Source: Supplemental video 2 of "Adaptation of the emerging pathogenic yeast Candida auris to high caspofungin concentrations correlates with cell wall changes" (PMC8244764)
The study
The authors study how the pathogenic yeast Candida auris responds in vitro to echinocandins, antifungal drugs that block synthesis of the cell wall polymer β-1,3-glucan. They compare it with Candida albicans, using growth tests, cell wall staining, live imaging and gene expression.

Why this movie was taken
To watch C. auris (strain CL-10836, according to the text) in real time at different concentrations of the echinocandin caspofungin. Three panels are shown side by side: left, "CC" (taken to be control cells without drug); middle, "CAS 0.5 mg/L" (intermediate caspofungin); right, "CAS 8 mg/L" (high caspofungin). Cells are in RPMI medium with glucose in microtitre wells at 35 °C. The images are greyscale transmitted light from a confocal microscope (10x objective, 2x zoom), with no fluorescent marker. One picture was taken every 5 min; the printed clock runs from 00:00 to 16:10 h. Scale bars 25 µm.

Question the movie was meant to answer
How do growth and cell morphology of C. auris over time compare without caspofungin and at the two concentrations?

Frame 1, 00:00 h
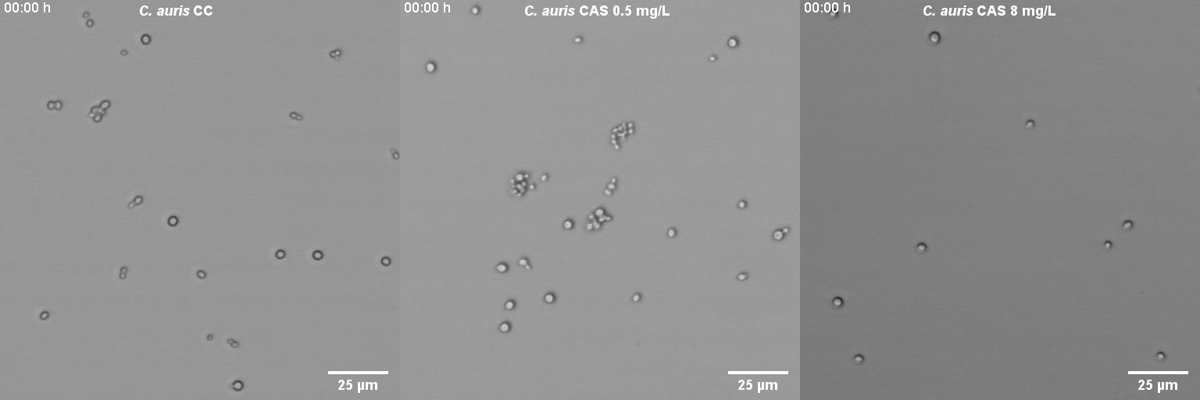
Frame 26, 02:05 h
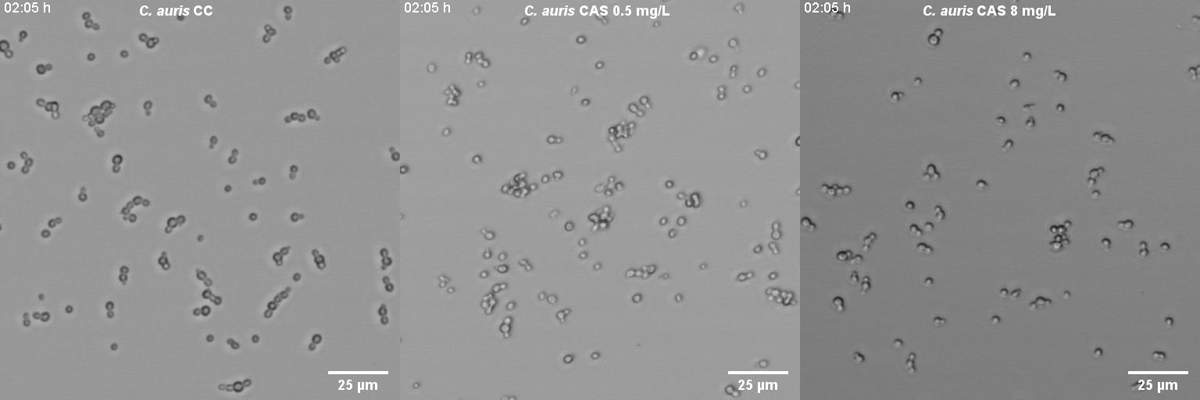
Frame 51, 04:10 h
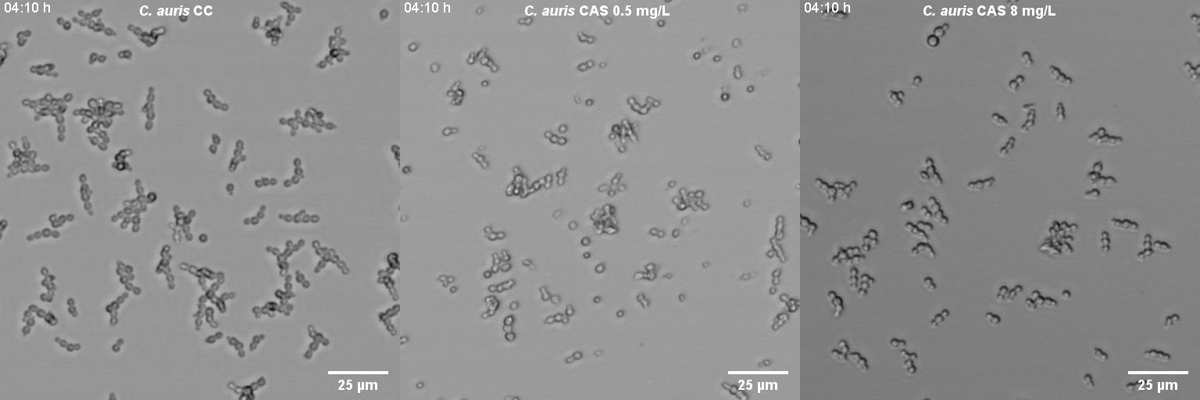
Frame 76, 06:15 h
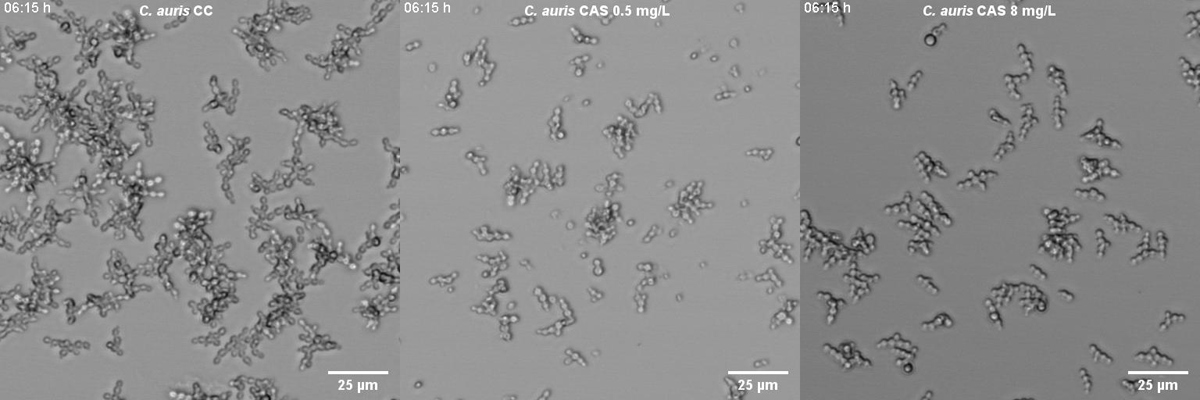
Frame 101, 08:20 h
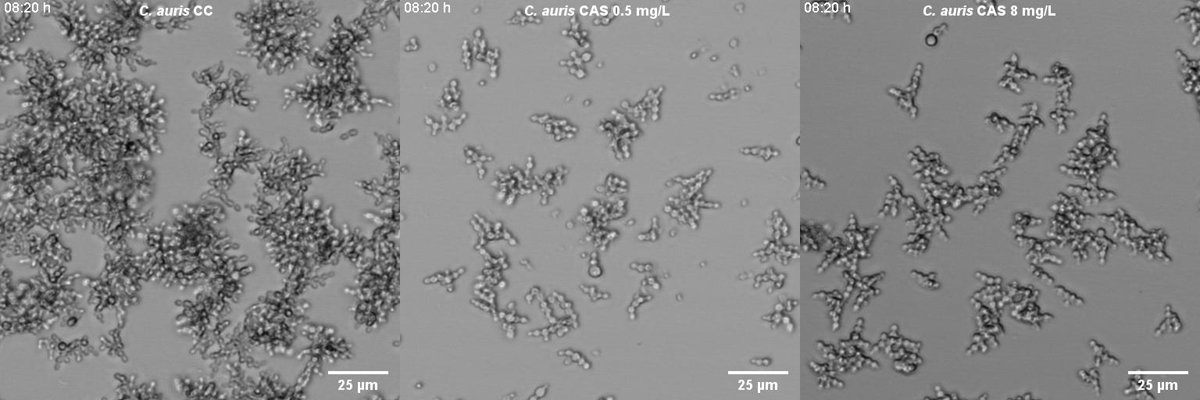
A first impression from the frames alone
Early cell collapse is concentrated at the lower caspofungin dose. At 0.5 mg/L at least fifteen single or paired cells turn into pale outlines within one 5 min step. At 8 mg/L only one clear collapse is seen, although followed survivors bud at similar rates at both doses. The higher dose therefore seems to differ in the fraction of cells killed, not in the budding rate of survivors. Chitin compensation, faster arrest of wall growth before the wall fails, or reduced drug activity at high dose are possible causes, none measured here. With one well per dose, unequal seeding or a difference in inoculum condition is the main alternative.

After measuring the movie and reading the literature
Low caspofungin dose collapses more yeast than high
In one well each, about thirteen isolated or paired Candida auris cells suddenly lost contrast, as if burst, in the first four and a half hours at 0.5 mg/L caspofungin and no isolated cell did so at 8 mg/L, which is the cell-by-cell view of the paradoxical growth that the source paper is about.

What is not established comes first. There is one well per dose and no death stain. When I followed isolated cells that were still contrasty at frame 18, the automatic score found 1 of 11 collapsed at 0.5 mg/L and 0 of 20 at 8 mg/L by frame 53 (p=0.35; a second one is visible by eye). So the killed fraction at each dose is not firmly measured, and some cells in the 0.5 mg/L well were pale by frame 12.

What is seen: caspofungin weakens the yeast wall, and a burst cell would lose its refractile contrast and stay as a pale outline. Over all cells in view in frames 6-54, 13 isolated or paired cells at 0.5 mg/L lose contrast abruptly and lastingly, with at least one more by eye, against no isolated cell at 8 mg/L or in control. The detector recovers 9 of 9 planted collapses at 8 mg/L. At frame 53, 9 of 36 isolated objects are pale at 0.5 mg/L, 0 of 24 at 8 mg/L and 1 of 21 without drug. Neighbours keep their contrast and the background is steady, so focus or brightness does not explain it.

The one other movie, C. albicans, points the same way by eye, about ten ghosts against two or three, although the automatic measures did not work there. Its wells start at similar density, which weakens the unequal-seeding rival but does not remove it.

The claim that survivors bud equally fast is not supported. Growing regions expand at a median 0.24 doublings per hour at 0.5 mg/L and 0.40 at 8 mg/L, and 10 of 27 against 0 of 14 regions do not grow. Dead cells in clusters bias the low-dose value down, and the fastest low-dose cell reaches 0.44.

The best explanation is paradoxical growth, the subject of the paper. Its dose curve for this strain dips at 0.5 mg/L and recovers by 8 mg/L; its text names exploded cells at the intermediate dose and no marked effect on C. auris at 8 mg/L; Figures 6 and 7 show both. Less lysis at high dose was reported in Aspergillus, and weaker killing at high dose in some C. auris isolates. Only counts and timing in one well per dose are added. Death is inferred from contrast loss, and no mechanism is tested.

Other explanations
1) Different inoculum or longer drug exposure before recording in the 0.5 mg/L well. For: area at frame 6 is 6.8% v 2.0%, pale objects 4 of 27 v 1 of 30 at frame 12, collapse by frame 6, few collapses in the frame-18 cohort. Against: collapses continue to frame 54, the C. albicans wells start at similar area, 5.4% and 5.7%, and plate curves agree. About 0.15.
2) Optical or focus artefact. For: panels differ in brightness and shading. Against: neighbours keep contrast, background steady, planted losses recovered 9 of 9. About 0.03.
3) Cells lifting off. Against: most remain as outlines in place; movement events removed. About 0.02.
Mechanisms are not tested. Context only: chitin in C. auris rose about 9-fold at 0.5 and 10-fold at 8, which is weak evidence against total chitin alone. Faster growth at 8 than at 0.5 is weak evidence against growth arrest as the protection; an initial arrest before recording is not excluded. Drug activity at 8 mg/L was not measured.

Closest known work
Nearest opened: PMC8244764 (source): same movies, exploded cells at the intermediate dose and growth at 8; no counts.
PMC3334906 (opened): Aspergillus fumigatus; hyphal tip lysis most apparent near the MIC of caspofungin and reduced at higher doses; suggests faster growing cells are more vulnerable. Differs: hyphae, and higher doses slowed growth more.
PMC8073555 (opened): C. auris killing curves; some isolates killed more at lower than higher echinocandin doses ('mini-paradoxical effect'). Differs: colony counts, other isolates.
PMC12450983 (opened): C. albicans paradoxical growth, stress pathways and aneuploidy; no single-cell lysis in passages read.
Abstract only: PMC11080008 (Eagle effect in C. auris), PMC2271054 (chitin rescue). PMC9239232: word search without a match.
Left as new: only single-cell timing and counts of collapse in one C. auris well per dose.

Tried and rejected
First detector: many false events from moving cells, so C. auris candidates were checked in strips. Pale threshold fails for C. albicans ghosts. The Fisher test in a check used guessed denominators and is not relied on. Small-object gallery too incomplete for fates. Followed cohort from frame 18: not significant, kept in the report as evidence against a firm killed fraction. Field area mixes living and dead cells, so growth was also measured per region.

